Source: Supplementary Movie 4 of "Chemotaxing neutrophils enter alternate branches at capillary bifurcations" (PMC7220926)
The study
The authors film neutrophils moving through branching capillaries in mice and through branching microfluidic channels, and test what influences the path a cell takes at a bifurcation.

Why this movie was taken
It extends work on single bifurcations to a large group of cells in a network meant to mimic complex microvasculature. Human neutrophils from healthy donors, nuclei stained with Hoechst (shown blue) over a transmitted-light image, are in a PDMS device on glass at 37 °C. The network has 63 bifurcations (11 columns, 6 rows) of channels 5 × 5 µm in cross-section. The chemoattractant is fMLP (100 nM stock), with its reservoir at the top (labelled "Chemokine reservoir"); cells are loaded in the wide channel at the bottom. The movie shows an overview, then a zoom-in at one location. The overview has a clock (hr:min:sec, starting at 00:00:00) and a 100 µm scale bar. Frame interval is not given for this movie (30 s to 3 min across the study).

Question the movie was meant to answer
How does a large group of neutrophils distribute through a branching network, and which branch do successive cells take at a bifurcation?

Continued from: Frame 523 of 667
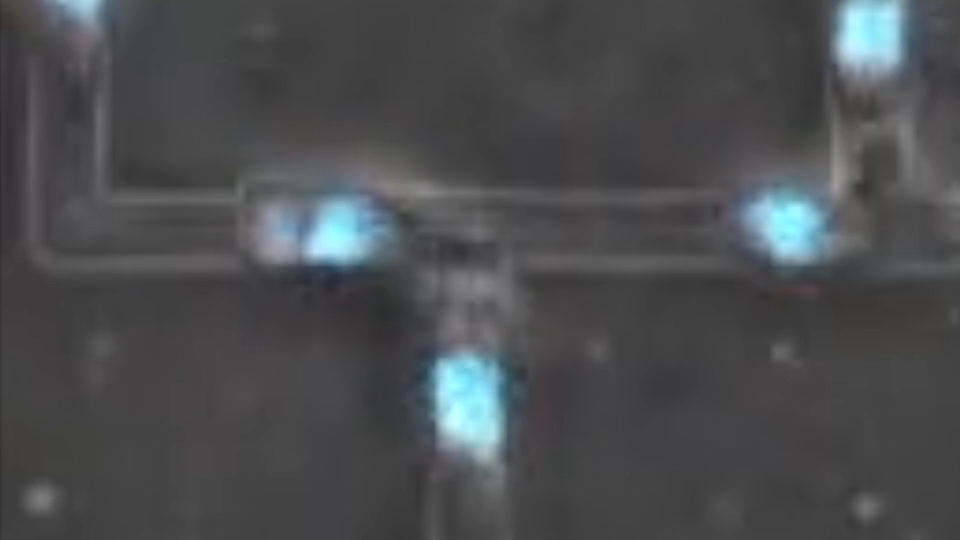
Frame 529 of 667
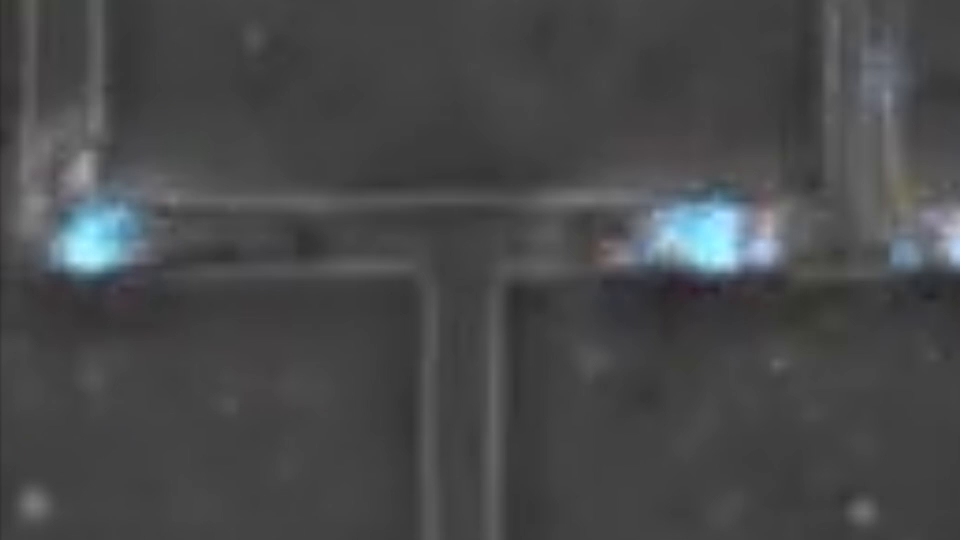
The sixth neutrophil has chosen the inner arm, as both local obstruction and alternation predicted. It first probes both arms while its nucleus is at the stem's mouth. It then moves inward behind a distinct front while some material, its losing front or the fifth cell's rear, remains on the outer side. Its nucleus is now about 21 µm into the inner arm. At its decision the fifth cell was only about 19 µm along the outer arm, while the fourth had reached the far corner of the inner one, so the inner side probably offered freer fMLP supply or lower resistance near the fork.

The order is outer, inner, outer, inner, outer, inner, about one in thirty-two by chance. The fifth cell has reached the edge-channel corner, its front turning upward. At the other corner the fourth cell is in difficulty: it has extended both up the shared stem and into the neighbouring junction's arm, so its nucleus is stretched thin around the bend, with a dim part about 14 µm up the stem and the rest still in that arm. Probably two fronts are pulling the same cell in opposite directions. No other labelled cell lies close by in that arm, so both parts are most likely its own, and the sixth may soon run into it. The feeding stem is empty, so no next test is yet in view.

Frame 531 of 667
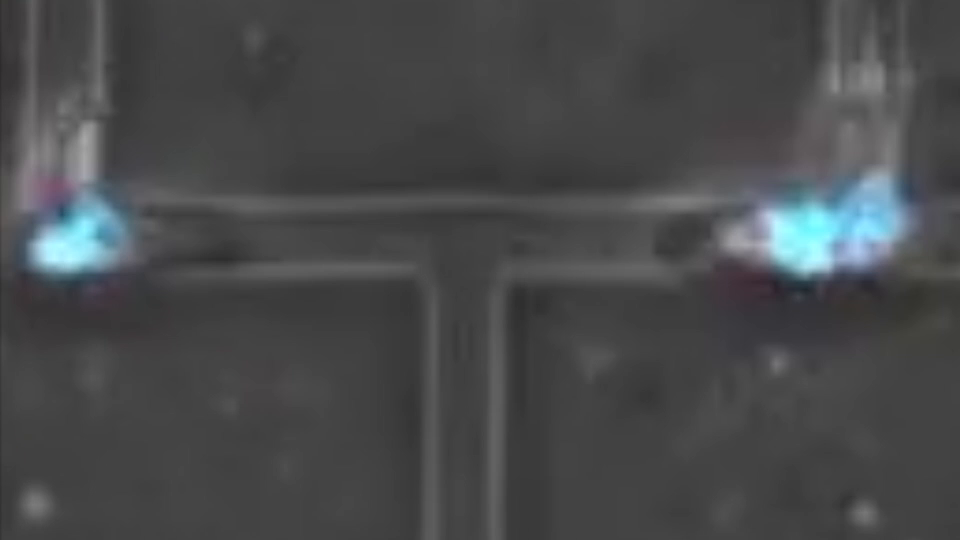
The sixth neutrophil has run into the fourth, which is still at the corner ahead of it. The sixth cell's nucleus has advanced about 8 µm to the base of the shared stem and now abuts another nucleus. That one is most likely the fourth cell's: it has withdrawn from the neighbouring arm and gathered itself at the corner, beginning to tilt upward, while cytoplasm fills the lower stem. The fourth cell's contest between two fronts has thus been settled in favour of the stem, probably as actin assembly failed on the losing side and myosin II reeled in that part of the cell. The fourth should leave first, with the sixth behind it. Its hesitation has let a cell that entered the inner arm well behind it catch up.

In the edge channel, with no such competitor, the fifth cell's front has risen further while its nucleus has settled into the corner, probably slowed by the sharp turn. Both arms near the fork and the feeding stem are empty, so the order remains at six choices.

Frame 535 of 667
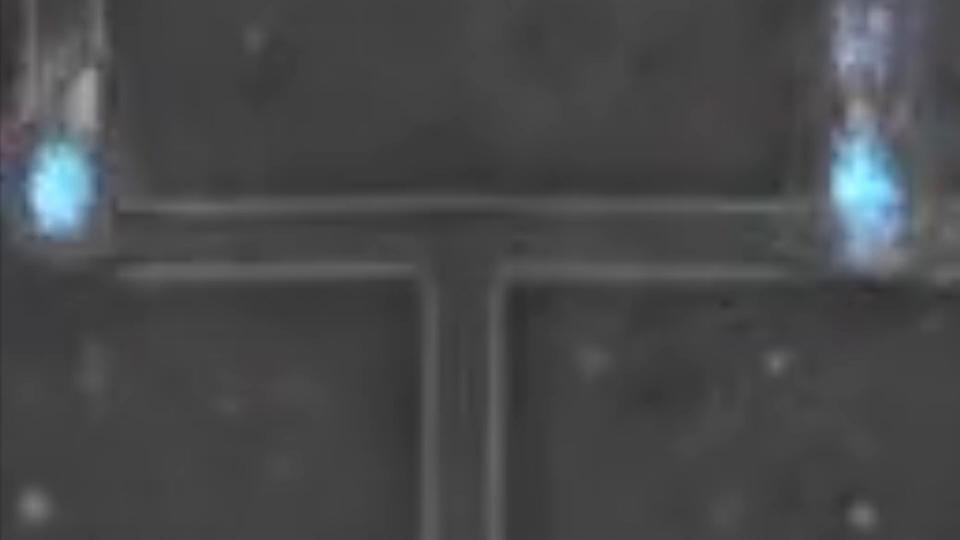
The fourth and sixth neutrophils are leaving up the shared stem in file. The fourth has gone first: its nucleus, now dim and drawn out, lies about 15 µm up the stem. The sixth cell's brighter nucleus has swung about 7 µm from the inner arm into the corner and stretched along the stem, its rear following completely. A paler lower part is probably another lobe of that nucleus, though some overlap with a second cell cannot be excluded. Contact therefore delayed the sixth cell only briefly, whereas the fourth lost about two minutes at this corner; probably once it moved, the sixth cell's front could extend upward while myosin II drew the nucleus around the bend.

The fifth cell's nucleus has also cleared its corner, rising about 4 µm into the edge channel. Both arms and the feeding stem are now empty, so the count stays at six choices. Each exit route still holds a cell, so a newcomer arriving now would meet a more balanced fork, with less reason to alternate.

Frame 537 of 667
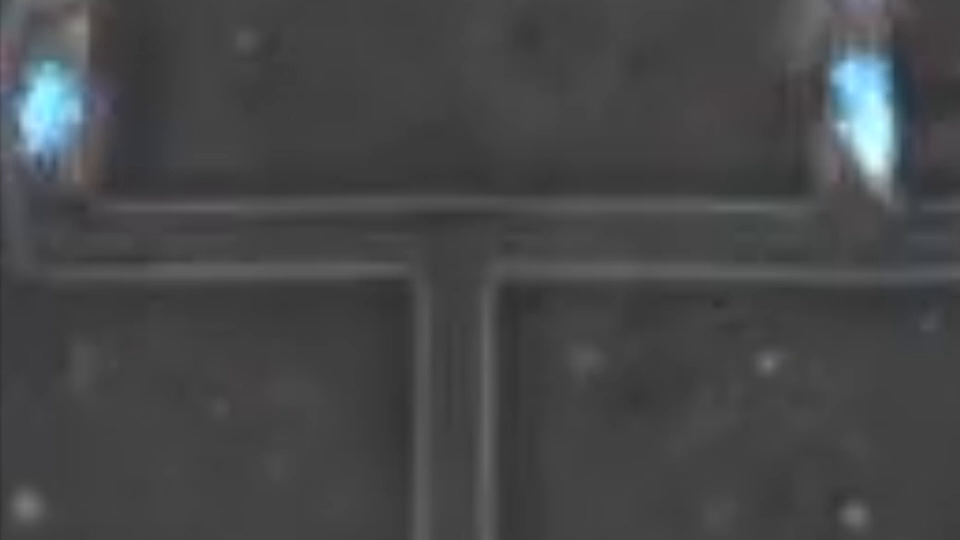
The fifth and sixth neutrophils have cleared their corners and are climbing in parallel. Their nuclei have each risen about 7 to 8 µm, one up the edge channel and the other up the shared stem. The sixth cell is therefore not visibly slowed by the fourth ahead of it, whose dim nucleus has almost left view. The sixth cell's nucleus now tapers to a thin point at the rear, lying against the stem wall away from the fork. Probably the front is pulling it upward while myosin II squeezes the rear and draws the last lobe out of the corner. The paler lower part I noted has moved up with it and no nucleus remains at the base, which favours a lobe of the same nucleus over a second cell.

The whole crossbar and feeding stem are now empty. Each exit route still holds a climbing cell, so a newcomer would meet roughly matched obstruction further ahead, and the order stays at six choices.

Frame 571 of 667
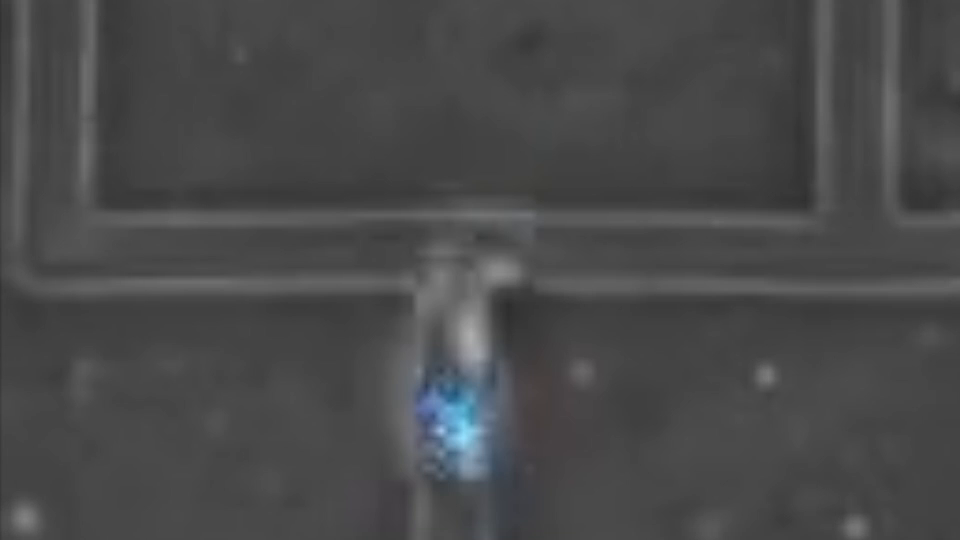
The stream has broken, and a seventh neutrophil is starting a new test at an emptied fork. The fifth and sixth cells climbed out of view soon after the last note, and the junction then stayed empty for about 5 min. The first six cells reached the fork roughly every 2 min; this one comes about 10 min after the sixth. Its front has risen about 22 µm up the stem to the fork in about a minute, at its predecessors' pace, so the gap reflects intermittent supply from below rather than slow cells here.

Its nucleus still lies about 12 µm below the fork's mouth, behind a front that reaches toward the far wall and bulges slightly inward, with no commitment yet. The matched obstruction I expected ahead is no longer in view: both arms and exit routes look empty, so fMLP supply and resistance have probably re-equilibrated, unless cells higher up still matter. Continued alternation would predict outer; if the bias depends on a nearby predecessor, either turn is plausible.

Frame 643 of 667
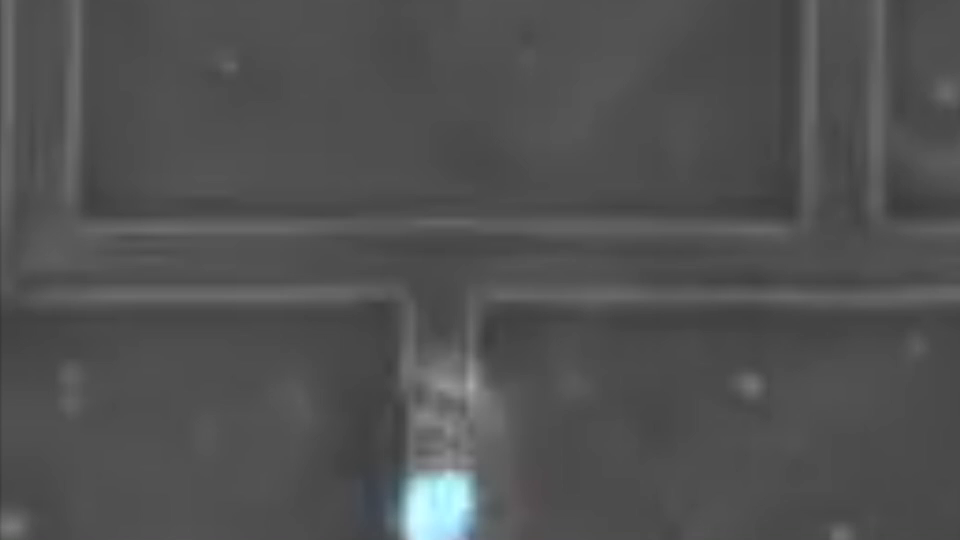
The seventh neutrophil, arriving alone, turned inward like the sixth, so the alternation has broken now that no predecessor is near. Its nucleus entered the inner arm about 30 s after reaching the fork and ran on to the shared stem. There it overshot slightly into the neighbouring junction's arm, met a cell coming from that side, and after about 1.5 min turned up the stem first, with the neighbour following. The full order is outer, inner, outer, inner, outer, inner, then inner after a gap of about 10 min. A single repeat could be chance, but it fits a bias that needs a recent predecessor rather than a fixed switching habit.

A later cell also came from the neighbouring junction and climbed the shared stem. Between those visits the view was clear, which suggests fMLP and resistance had time to recover. An eighth cell is now climbing the feeding stem, its front about 5 to 6 µm below the fork and its nucleus behind. It arrives about 15 min after the seventh, and no cell obstructs either arm, although the latest neighbour has probably just climbed the inner exit, which might slightly favour an outer turn.

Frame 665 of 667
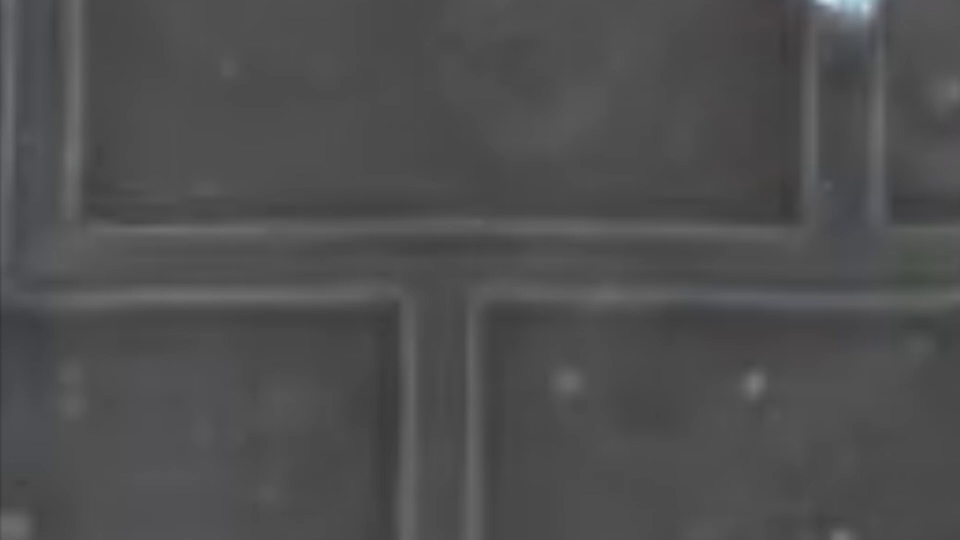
The last two neutrophils in view have split between the arms, outer then inner. The eighth reached the fork with neither arm obstructed, widened its front into both, then committed to the outer one. That fits the slight outer bias I suggested, but one turn could be chance.

A follower came up the stem close behind and probed both arms while its predecessor was still at the edge-channel corner, about 30 µm away. It then turned inward and swung up the shared stem, now almost out of view, with no neighbouring cell to delay it. The predecessor probably still lowered fMLP delivery or raised resistance on the outer side, letting the follower's inner front win while myosin II drew in the rear.

At this fork every close follower took the arm opposite its predecessor, six of six, about one in sixty-four by chance, whereas of the two cells arriving after long gaps one repeated the last turn and one did not. That favours an influence of a nearby predecessor here. Other first-tier forks showed close followers taking the same arm, so alternation helps spread a crowd without being a strict rule.

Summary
Human neutrophils climb a capillary-like network toward fMLP, probably with actin-driven fronts guided by receptor signalling and myosin II drawing the nucleus and rear through each turn. At 0:00 most cells were in the loading channel and a few had entered. The first wave reached the second tier by about 10 min, the sixth by 30 min and the reservoir by 32:30, at roughly 13 to 17 µm/min, so repeated turns did not stall it. The cells stayed spread across the network's width. From about 55 min a second group entered, and by 1:09 most of it had reached the second or third tier.

The close view replays one edge fork of the same network over about the first 44 min. Cells extend fronts into both arms, then keep one. Close followers there turned away from their predecessors, while beyond the fork streams met at a shared stem, jammed briefly and left in file. Probably a cell in one arm lowers fMLP delivery or raises hydraulic resistance there, favouring the other front. Attractant breakdown by the cells is another possibility: in a model based on *Dictyostelium*, single cells can substantially change their local attractant field (PMC4992739).

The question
The movie answers this partly. The group disperses: cells occupy many columns and leave through exits across the width rather than by one dominant route (frames 169 to 429). At the enlarged fork, successive cells turned outer, inner, outer, inner, outer, inner (frames 455 to 529). After a gap of about 10 min a seventh turned inward again (frames 571 to 585), and about 15 min later a pair went outer then inner (by 665). All six close followers took the arm opposite their predecessor, about one in sixty-four by chance, whereas the isolated seventh repeated the last turn. That points to a nearby predecessor rather than a fixed habit. But this is one selected edge fork with unequal downstream routes. At other first-tier forks the pattern was mixed: at one, two cells turned one way and the next three the other, and at the fork beside it two in a row took the same arm (frames 113 to 149). The movie supports alternation locally, not as a strict rule, and does not identify its cause.

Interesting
First, early fronts can lose. The fourth cell pushed outward and then went inward, and the fifth leaned inward and then went outward (frames 511 to 523). At the next corner the fourth stretched its nucleus between two channels before withdrawing from one (frames 525 to 535). Path choice may be a reversible competition between fronts. I am fairly sure for the fourth cell, less for the fifth, whose lean overlapped its predecessor's rear. Imaging actin and myosin II faster, with either perturbed, would test this.

Second, neutrophils enter in bursts, with a second group from about 55 min (frames 385 to 429). Entrance searching, density or relay signals such as LTB4 could explain this. The bursts are clear, the cause is not. Varying loading density or blocking LTB4 receptors would help.

Third, a neutrophil may not seal its channel. One slow cell stayed in a single stem from about 27 min to the end of the overview, reaching the fork twice and falling back, yet a follower apparently overtook it inside the stem at 31 to 33 min. Another slow cell was passed at a fork (frames 407 to 421). The long stay is clear; the overtaking inside the stem rests on nuclear brightness and speed. If cells leak, obstruction would be partial, which might explain why alternation fails at some forks. Following a fluorescent tracer past single cells while scoring their followers' turns could test it.

